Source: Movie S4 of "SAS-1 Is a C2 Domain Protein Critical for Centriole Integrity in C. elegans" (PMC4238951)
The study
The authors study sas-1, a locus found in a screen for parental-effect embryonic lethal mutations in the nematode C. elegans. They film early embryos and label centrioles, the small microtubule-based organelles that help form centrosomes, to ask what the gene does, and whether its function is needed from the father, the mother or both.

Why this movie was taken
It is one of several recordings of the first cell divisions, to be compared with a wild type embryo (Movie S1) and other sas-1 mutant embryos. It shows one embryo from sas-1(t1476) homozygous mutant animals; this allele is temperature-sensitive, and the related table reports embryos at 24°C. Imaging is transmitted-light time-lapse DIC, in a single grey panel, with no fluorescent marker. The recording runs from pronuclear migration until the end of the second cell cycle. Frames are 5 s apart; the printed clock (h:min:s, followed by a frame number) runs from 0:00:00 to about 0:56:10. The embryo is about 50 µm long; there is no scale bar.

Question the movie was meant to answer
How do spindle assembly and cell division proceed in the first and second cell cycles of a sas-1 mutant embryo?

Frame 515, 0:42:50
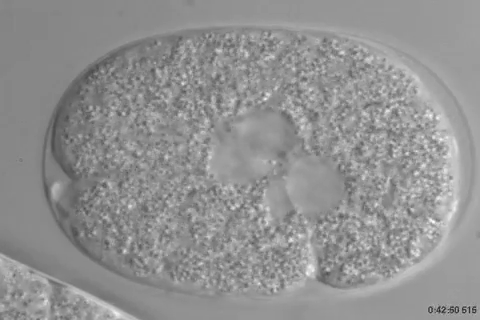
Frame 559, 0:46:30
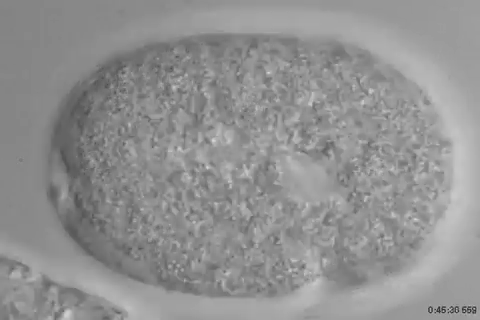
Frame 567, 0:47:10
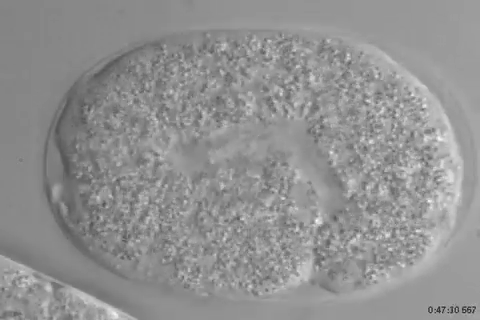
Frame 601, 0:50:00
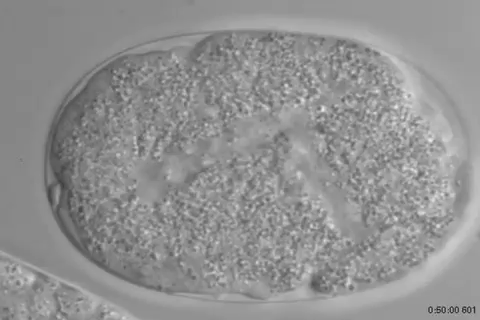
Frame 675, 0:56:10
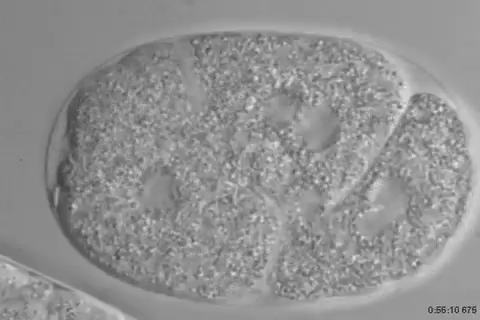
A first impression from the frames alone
The deepest flank furrow lies between two poles not joined by a spindle arm, like a Rappaport furrow. Frames: the arched spindle has two arms, anterior end to bend and bend to posterior end. No yolk-poor arm joins the two outer ends. The flank furrow nevertheless advances into this gap from about 51:20 and separates the anterior nucleus from the posterior one. The fold crossing the anterior arm, which does have a midzone, is only a short pale streak at 56:10. Established knowledge: in a toroidal sand-dollar egg, a furrow can form between asters of neighbouring spindles with no chromosomes between them. Inference: the undivided sas-1 zygote may recreate that geometry naturally, with overlapping non-sister asters furrowing as well as a midzone does. The notes say 'neighbouring asters or midzones' and do not separate the two cases. The furrow site also pre-existed, so aster pairing may only have reactivated it.

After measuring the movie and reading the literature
Old furrow reused beside a three-pole spindle
In one mutant worm embryo with a bent three-pole spindle, a furrow deepens between two poles that no spindle arm joins in the filmed plane, but it deepens from a leftover groove of the previous failed division and appears to meet a longer furrow that cuts across a real spindle arm, so it need not be a furrow made by two unlinked poles.

What cannot be tested comes first. This is one event in one embryo, in one plane, with no marker for midzone or myosin and no second tripolar embryo in five other movies. The cause of the furrow is therefore open.

The question is whether an undivided sas-1 zygote with three spindle poles in a bent row makes a furrow between the two outer poles because their asters meet, with no spindle between them.

The basic geometry is real. Yolk-poor texture marks two arms, anterior pole to bend and bend to posterior pole. The straight path between the outer poles looks like ordinary cytoplasm in 5 of 5 frames, while the same measure picks out both arms. From about 51 minutes a fold on the lower flank advances into that gap and ends between the anterior and posterior nuclei.

Two facts weaken the proposed reading. First, the fold is not the deepest. A furrow from the posterior upper cortex is at least as long in 7 of 7 frames and cuts across the posterior arm. At 667-671 a pale line links the two tips; in the last frame the link is unclear. A ring that cuts the posterior arm has to pass between the outer poles somewhere, so a furrow there does not show that the outer asters placed it (inference).

Second, the site is old. The fold formed in the first cycle, when one aster was evident, reached about 10 µm, shrank to a notch of about 1.5 µm, and deepened again at the same place. Monopolar mitoses furrow deeply in 3 of 3 movies (S2, S3, S4), so a furrow here needs no aster pair.

Distances do not decide. In 4 of 4 frames of re-advance the mouth lay 5.5-8.4 µm off the line equidistant from the outer poles, against the aster reading. It was equally far from midway between bend and posterior poles, against mine. By the end it lay near the outer-pole bisector and nearly equidistant from all three nuclei. In Movie S2 the second furrow did not re-use the old site, also against mine.

The paper reports tripolar spindles and their centriole content; I found no furrow analysis in the passages and figures examined. The class of event is known from Dictyostelium, and asters and midzone can each induce furrows in C. elegans. A C. elegans paper on furrow number with tripolar spindles exists but could not be opened.

I conclude, at about 50%, that in this embryo an old furrow deepened again as one side of the posterior cell's cleavage. A furrow set by the unlinked aster pair is possible at about 20%.

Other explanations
1. Rappaport-type furrow set by the unlinked A and P asters, about 20%. For: no straight A-P arm in plane (5 of 5 frames); mouth near the A-P bisector in 3 of 3 late frames. Against: the site pre-exists; it is 5.5-8.4 µm off the bisector in 4 of 4 earlier frames; it appears to join a furrow crossing a real arm. Test needed: aster ablation or midzone depletion; not possible here.
2. General aster-dependent cortical relaxation, which lets furrows form where asters are far away and needs no aster pair, about 20%. For: furrows in monopolar mitoses in 3 of 3 movies (S2, S3, S4); inhibition of contractility by asters is established in C. elegans (PMC9799973); the final near-equidistance from all three nuclei fits. Against: does not by itself explain the use of the old notch. It overlaps with the leading explanation.
3. A hidden A-P arm or midzone in another plane, about 10%. For: single plane; tripolar figures in Fig. 3J span top and bottom planes. Against: no sign of one through several focal shifts.
4. Optical or compression artefact: rejected. The fold is continuous over many frames and displaces cortex and yolk.

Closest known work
Nearest paper opened: PMC7349700, multinucleate Dictyostelium cells. Unilateral furrows form between asters even when no spindle joins them, and two such furrows join into a ring that separates a daughter. Same: one-sided furrows that meet to isolate a nucleus, one of them between unlinked poles. Differs: organism, cell fusion, no earlier furrow scar. Left as new: only that one tripolar sas-1 embryo shows this layout, with an old groove involved.

PMC9799973 (opened): reviews that in C. elegans embryos midzone and asters can each induce furrows, and that aster position inhibits contractility. Differs: the passages read do not treat tripolar spindles.

PMC10627822 (opened): enucleated C. elegans embryos with sister and non-sister centrosomes in shared cytoplasm; cytokinesis failed. Asters without chromosomes did not divide these embryos, mildly against the aster-only reading.

PMC6727771 (Kondo and Kimura 2019, 'Choice between 1- and 2-furrow cytokinesis in C. elegans embryos with tripolar spindles'): could not be opened. Its title, in the reference list of PMC10627822, shows furrow number with tripolar spindles in this embryo has been studied. Whether it covers an armless gap or an old furrow is unchecked, so novelty cannot be claimed against it.

Baruni et al. 2008 ('Cytokinetic furrowing in toroidal, binucleate and anucleate cells in C. elegans embryos'): seen only as a citation in PMC7401816 (opened); content not read.

PMC3926696 (Argiros 2012, Rappaport furrows in echinoderms): could not be opened.

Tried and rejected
Curved A-P paths in the arm scan gave low scores at the limit of bowing (6.4-8.3 at 569-587); I disregarded these because such paths probably run into the real arms, which was not separately tested. Reading the flank furrow as a new second-cycle furrow: rejected because the notch persists. Reading it as exactly on the A-P bisector, or exactly on the B-P equator, during re-advance: both rejected by 4 of 4 frames. Old furrows always being re-used: not upheld by S2. Movies S5 and S8 were not opened; their captions stop at the end of the first cycle.

